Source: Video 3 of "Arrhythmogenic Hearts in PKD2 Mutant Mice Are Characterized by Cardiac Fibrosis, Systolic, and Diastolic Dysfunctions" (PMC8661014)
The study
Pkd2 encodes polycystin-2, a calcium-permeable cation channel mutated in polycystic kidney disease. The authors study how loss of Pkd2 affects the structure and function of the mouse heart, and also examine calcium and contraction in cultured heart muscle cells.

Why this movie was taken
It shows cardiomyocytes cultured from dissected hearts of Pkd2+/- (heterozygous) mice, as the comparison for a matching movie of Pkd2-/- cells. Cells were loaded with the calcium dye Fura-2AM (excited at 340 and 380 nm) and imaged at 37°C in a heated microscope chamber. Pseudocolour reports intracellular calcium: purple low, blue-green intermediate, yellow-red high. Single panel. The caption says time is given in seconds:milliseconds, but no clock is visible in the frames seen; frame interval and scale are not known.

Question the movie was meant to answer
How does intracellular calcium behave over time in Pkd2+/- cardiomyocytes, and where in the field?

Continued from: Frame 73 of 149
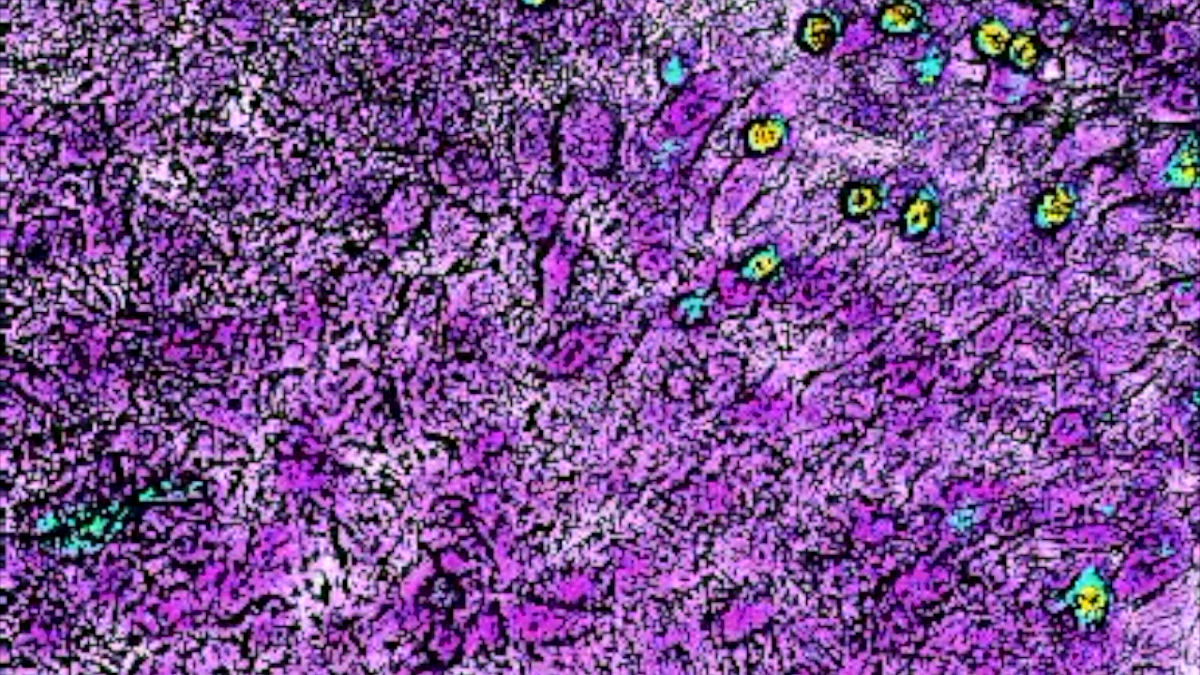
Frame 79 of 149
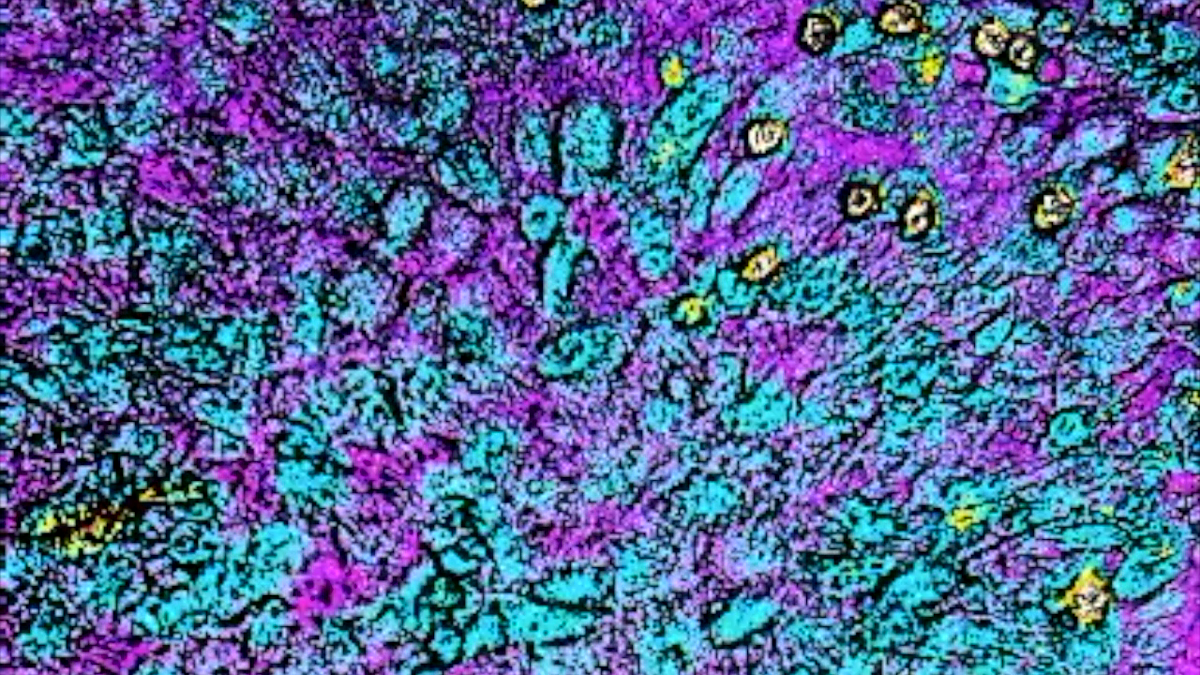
The heart cell layer fires a third time: within one ratio image, most spread and elongated cells go together from their lowest Fura-2 ratios to clear intermediate levels, with no visible wavefront. Shortening has barely begun, with the cells moved only as far as at frame 25, although calcium is already near the level of the first peak. Calcium therefore leads contraction, as excitation-contraction coupling requires.

Onsets at frames 25, 49 and 79 are four, then five ratio images apart. The second beat was first imaged with strong shortening and this one near its start, so the true pause was probably longer than five images and the gap before it shorter than four. That supports recurrent excitation, probably shared through gap junctions, but not an even beat; sparse sampling could also hide beats.

This step is large and starts from near-complete recovery. A longer pause may have let SERCA refill the reticulum for a bigger ryanodine-receptor release, although the sample may simply fall nearer the peak.

The compact cells return to the top of the scale, and the bright elongated cell climbs from intermediate to high, so they again follow the layer from a raised baseline. Patches around the compact cluster and among responders stay low, arguing against a field-wide offset alone and fitting fibroblasts or weakly coupled cells.

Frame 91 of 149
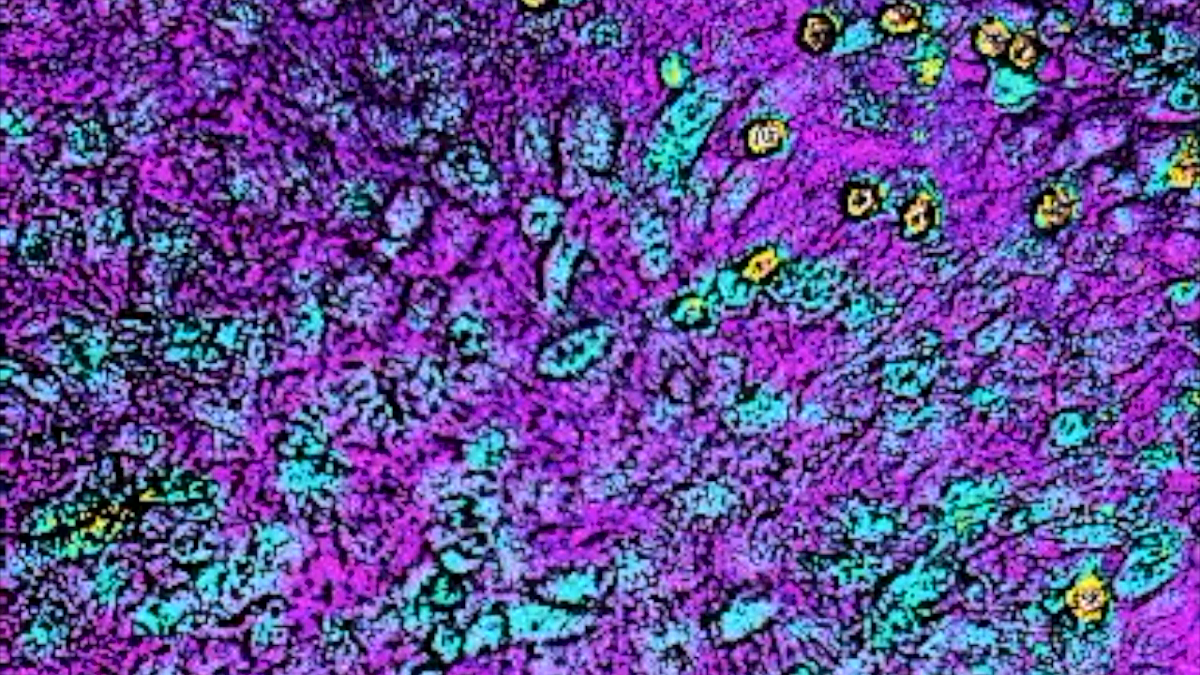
The heart cell layer holds its third calcium load through a second ratio image, with only slight further gain in some cells, then clears much of it in one large step. Contraction runs behind. Shortening roughly triples during that second image, although calcium hardly rises, and most of it persists after Fura-2 ratios have fallen across the field and tissue between responding cells is back to low. The second raised image is probably near the peak, where ryanodine-receptor release and removal roughly balance; SERCA and the sodium-calcium exchanger then dominate, while force decays later.

The course of shortening, small, then large, then still large as calcium falls, closely repeats the first transient. The second probably looked brief in part because it was first sampled later in its course.

Many of the same rounded and elongated cells again stay intermediate. They reached low levels after the second transient, and they were ahead on the first rise, so a larger load fits better than a fixed high baseline or slow removal alone. The compact cells drop from the top of the scale but remain high, and the bright elongated one loses most of its high signal. No front of recovery is visible.

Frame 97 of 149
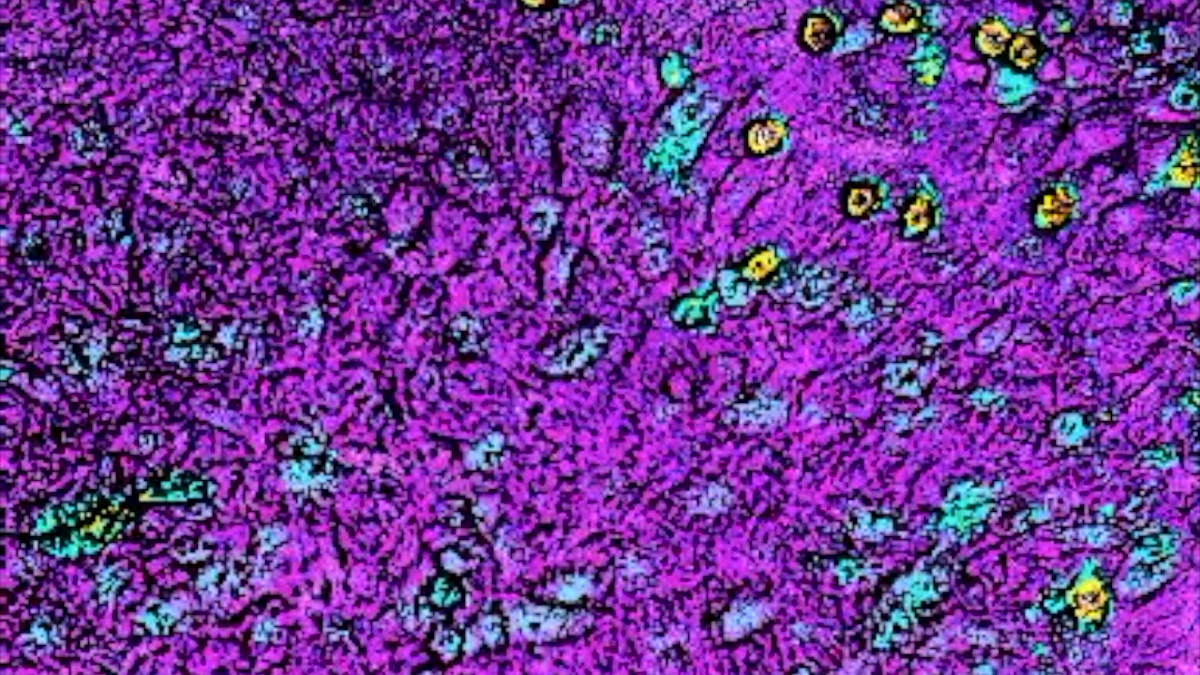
The heart cell layer continues clearing its third calcium load and now relaxes, its cells returning most of the way to their resting places. Within one ratio image, many cells that had stayed intermediate reach low Fura-2 ratios and merge with the tissue around them. The rest, including several oval and elongated cells, dim in place but remain above their neighbours. All three transients now show this staggered recovery in largely the same cells, so it probably reflects lasting differences. Since these cells also led the first rise, a larger release or higher starting ratio falling at a similar rate is the simplest reading; weaker SERCA or exchanger removal remains possible.

The compact cells now separate into two groups. The brightest rounded ones come down only slightly from the top of the scale, whereas a few smaller ones at the cluster's edge and beside the arc of cells below it drop from high to intermediate. The bright elongated cell, which had already lost most of its high signal, changes little more. The small cells can still remove calcium; the rounded ones are probably the better candidates for overload, though their thickness may distort the ratio.

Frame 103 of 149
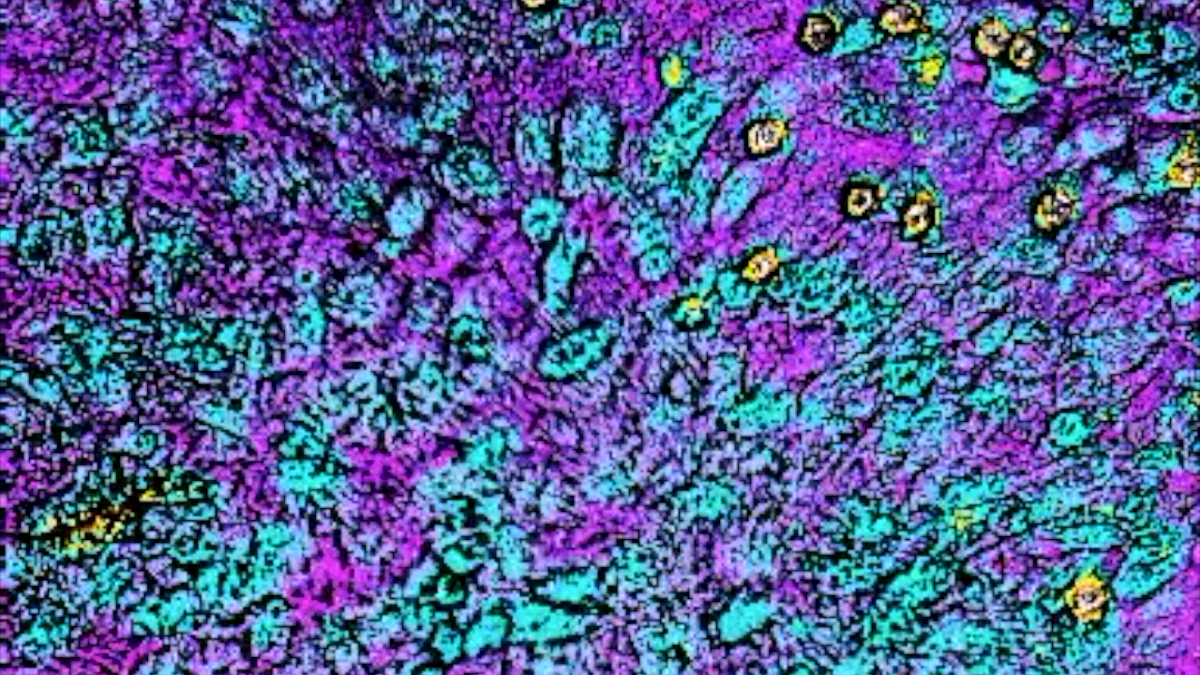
The heart cell layer fires and contracts a fourth time: after the held low image, cytosolic calcium rises together in most spread and elongated cells in one step, with no wavefront, and cell outlines are drawn toward the common zone a little further than in any earlier beat. Onsets at frames 25, 49, 79 and 103 are four, five and four ratio images apart. The first and third beats were first imaged with shortening barely begun, the second and fourth with it already strong. If all beats have a similar time course, the true gaps are shorter than four, longer than five and shorter than four images, so beats may come in pairs. Quicker calcium release and shortening in alternate beats could look the same, and a faster beat could be aliased.

The oval and elongated cells that had kept residual calcium rise again before fully recovering, and many low neighbours join, so incomplete clearance does not block the next release. Small cells at the compact cluster's edge return from intermediate to high, while the bright rounded ones gain only slightly, near the top of the scale. Patches around them stay low.

Fine oriented streaks appear across the layer, as they did whenever shortening was strong, probably from tissue movement between the paired exposures.

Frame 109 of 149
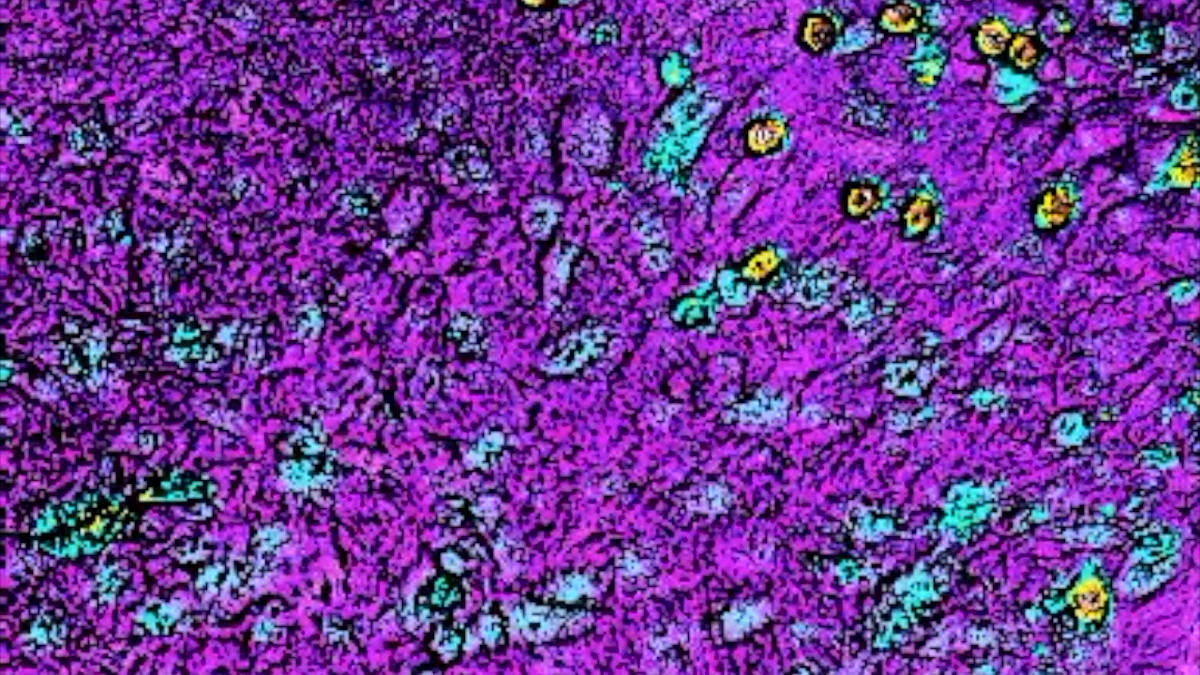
The heart cell layer clears most of its fourth calcium load within one ratio image and relaxes almost completely. Fura-2 ratios fall together to low across most spread cells, as SERCA and the sodium-calcium exchanger probably overtake release. The familiar oval and elongated cells dim but stay above their neighbours, and recovery shows no front.

The second and fourth transients look alike: each is first imaged with strong shortening and is mechanically over one image later. The first and third also look alike, each caught with shortening just beginning and still strong as calcium fell. A repeating pair of beats, a short gap then a long one, would explain this better than an even rhythm. Later sampling accounts for part of the difference, but relaxation after the second beat of each pair also seems quicker, so a weaker or briefer contraction after the short gap is possible, as in true alternans.

Small cells at the compact cluster's edge drop from high to intermediate, as does most of the bright elongated cell. The rounded cells come down only slightly, so they retain the most calcium, though thickness may still distort their ratios. The streaks fade across the layer as it relaxes.

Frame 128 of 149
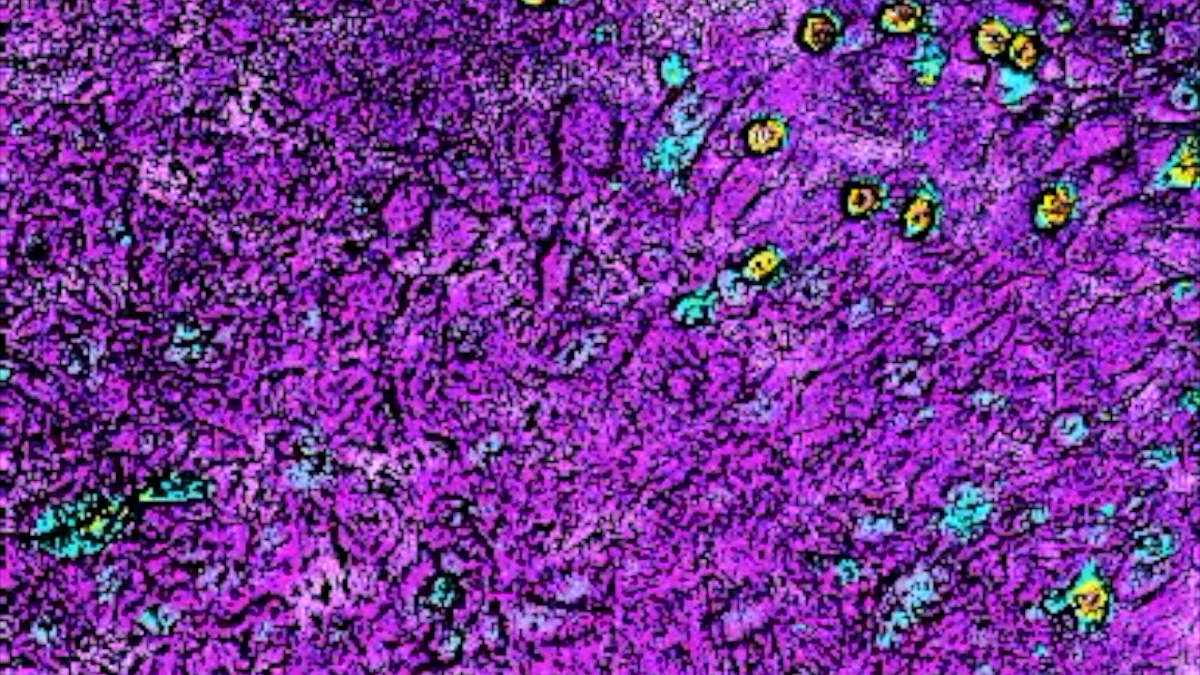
The heart cell layer finishes clearing its fourth calcium load, then makes a small, brief rebound without contracting. Most oval and elongated cells that still held calcium first fall to near-low Fura-2 ratios. One image later, the same cells partly rise together, mostly to below their previous residual level, and then fall again by the current frame. The cells stay at their resting places throughout, unlike in the four large transients.

The rebound comes three ratio images after the fourth onset. It could be a weak early release from a partly refilled reticulum, too small to activate the myofilaments measurably. It could also be a full beat caught only on its late tail, since the layer was already relaxed on earlier tails at higher ratios; sparse sampling would then be hiding beats. Because the tissue between cells shifts too, a ratio offset may contribute.

The rounded compact cells barely change and stay high, which again suggests sustained raised calcium, while smaller neighbours and the bright elongated cell follow the dip and rebound only slightly.

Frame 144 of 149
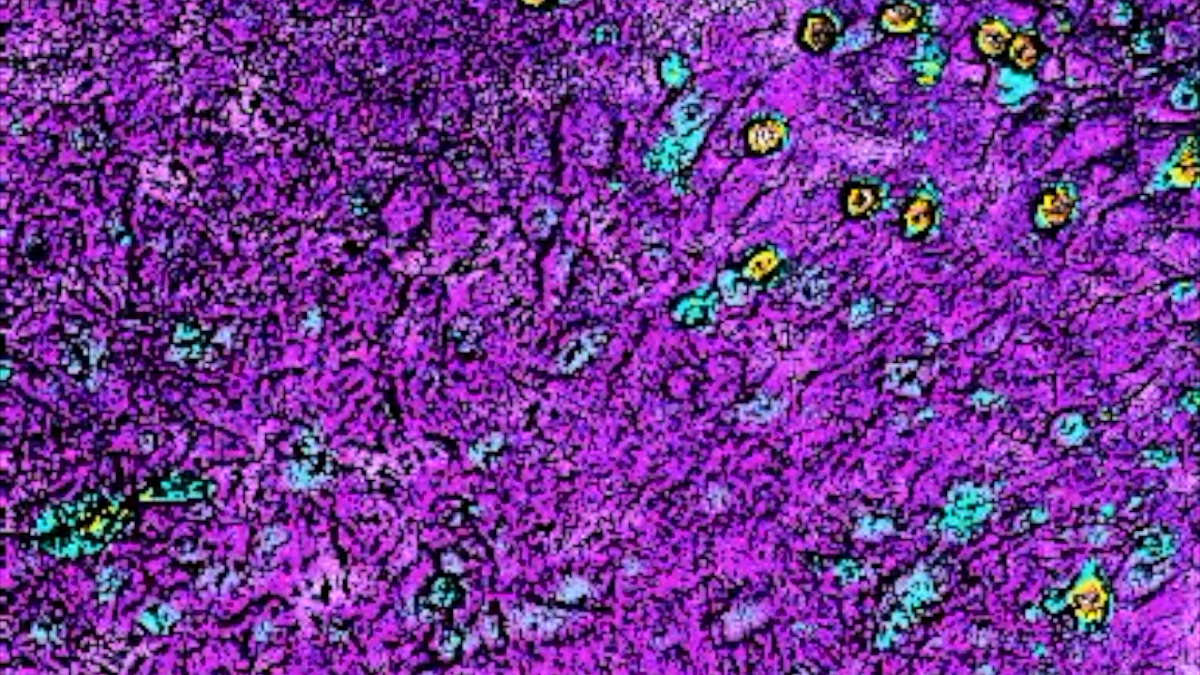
The heart cell layer makes another weak calcium rise. Many of the oval and elongated cells that rebounded before go up together by one small step, from near-low to low-intermediate Fura-2 ratios. One ratio image later they partly fall, but stay slightly above where they started. Most of the layer remains low and in its resting position, unlike in the four large transients, and no front is visible.

This rise comes five ratio images after the fourth onset and only two after the last rebound, so it does not fit the spacing of the large beats. The layer does not contract with either weak rise. Smaller releases from a partly refilled reticulum, with ryanodine receptors still recovering, could explain both, as could faster beats sampled on their late, already relaxed tails. The areas between cells also move up and down a little with these steps, so a small ratio offset is not excluded.

The rounded compact cells and the bright elongated one barely follow, so their raised calcium persists largely independently of this weak rise.

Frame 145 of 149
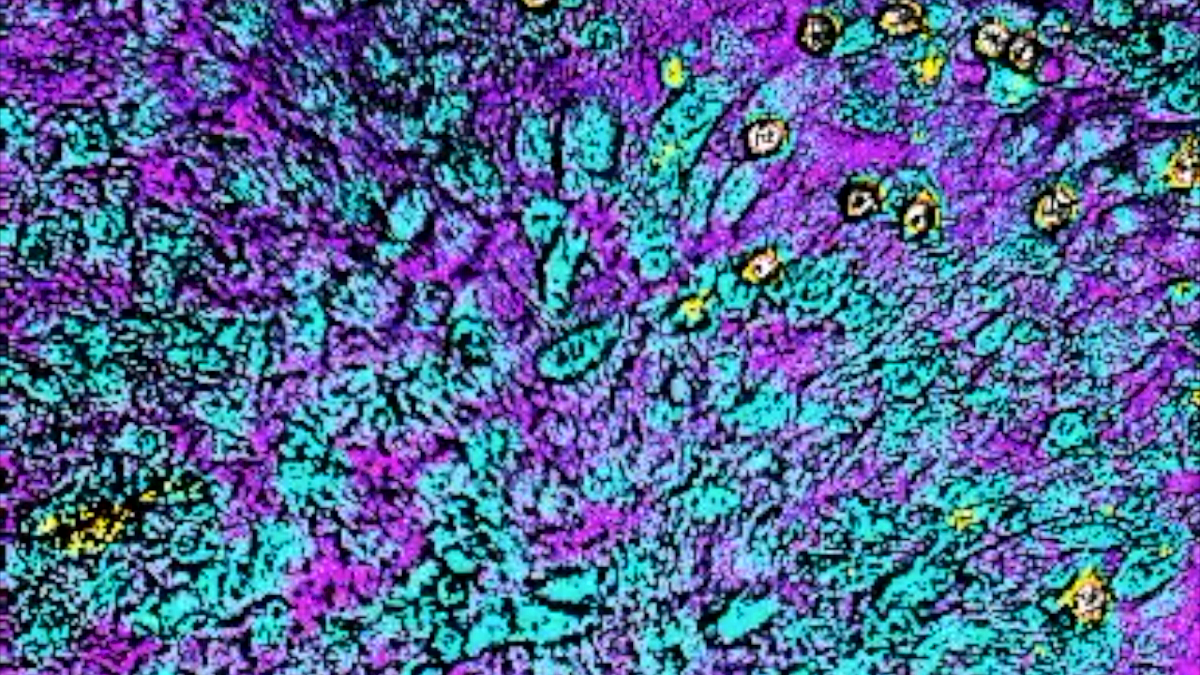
The heart cell layer fires a fifth large calcium transient and makes its strongest contraction. Within one ratio image, most spread, oval and elongated cells go together from low to clear intermediate Fura-2 ratios, with no wavefront. Cell outlines on the side away from the compact cluster are drawn toward the common zone by roughly one-seventh of a rounded cell's width, well over half again as far as in the fourth beat, and the tissue there is compressed by a few percent. Calcium is no higher than in the earlier large beats. The longer pause may have let the myofilaments and reticulum recover for a stronger beat, or this image may simply catch peak shortening. The two weak rises did not mark a failing layer.

This large onset comes seven ratio images after the fourth and only two after the last weak rise, so the large beats are irregular at this sampling. Paired beats, weak releases between strong ones, or a faster beat often caught on its tail could each fit.

The rounded compact cells move to the top of the scale, and small neighbours and the bright elongated cell climb from intermediate to high, so they still follow strong beats. Patches stay low around the cluster and among the responding cells, so the response is widespread but mosaic. Oriented streaks return with the movement.

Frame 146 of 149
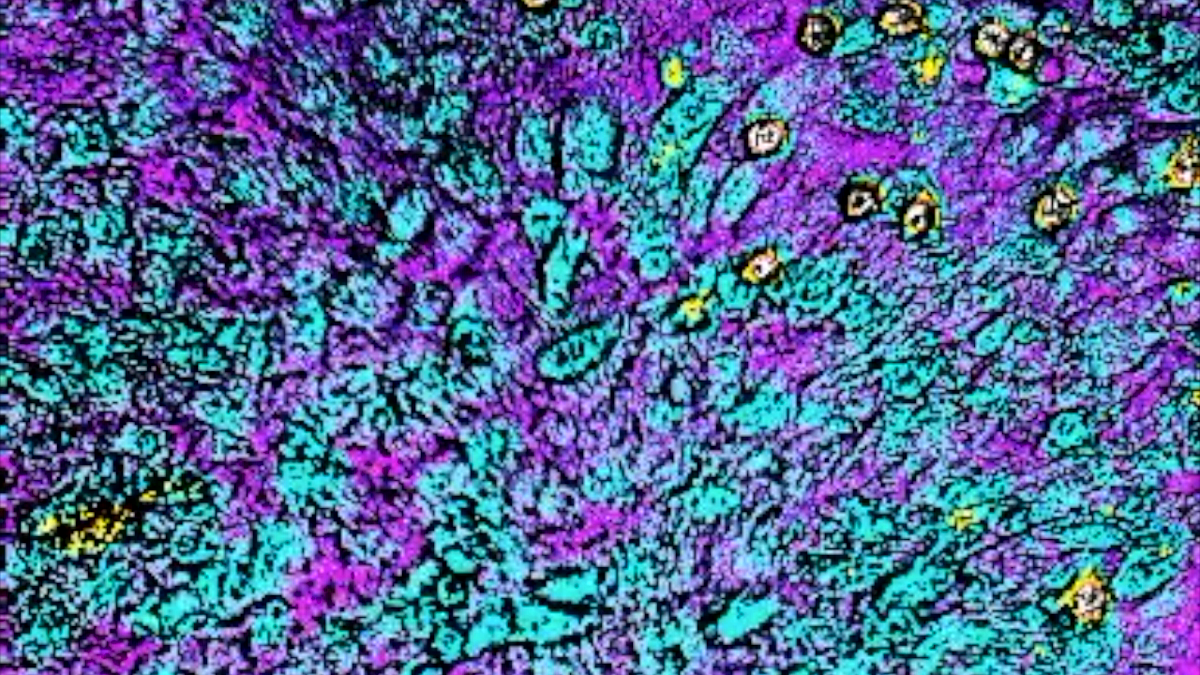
The heart cell layer shows no measurable change: the spread, oval and elongated cells keep the intermediate Fura-2 ratios of the fifth transient, the tissue stays in its contracted position, and the rounded compact cells stay near the top of the scale. This is almost certainly the same ratio image held over, so the steadiness is not evidence of a calcium plateau, of a sustained contraction, or of release and removal in balance. If the six-frame hold continues, the movie ends before the next image, leaving the recovery and relaxation from this transient unseen.

The low patches among the responding cells, both around the compact cluster and well away from it, are the same ones that stayed low in earlier transients. They probably hold fibroblasts, weakly responding cardiomyocytes or gaps, which the ratio alone cannot tell apart.

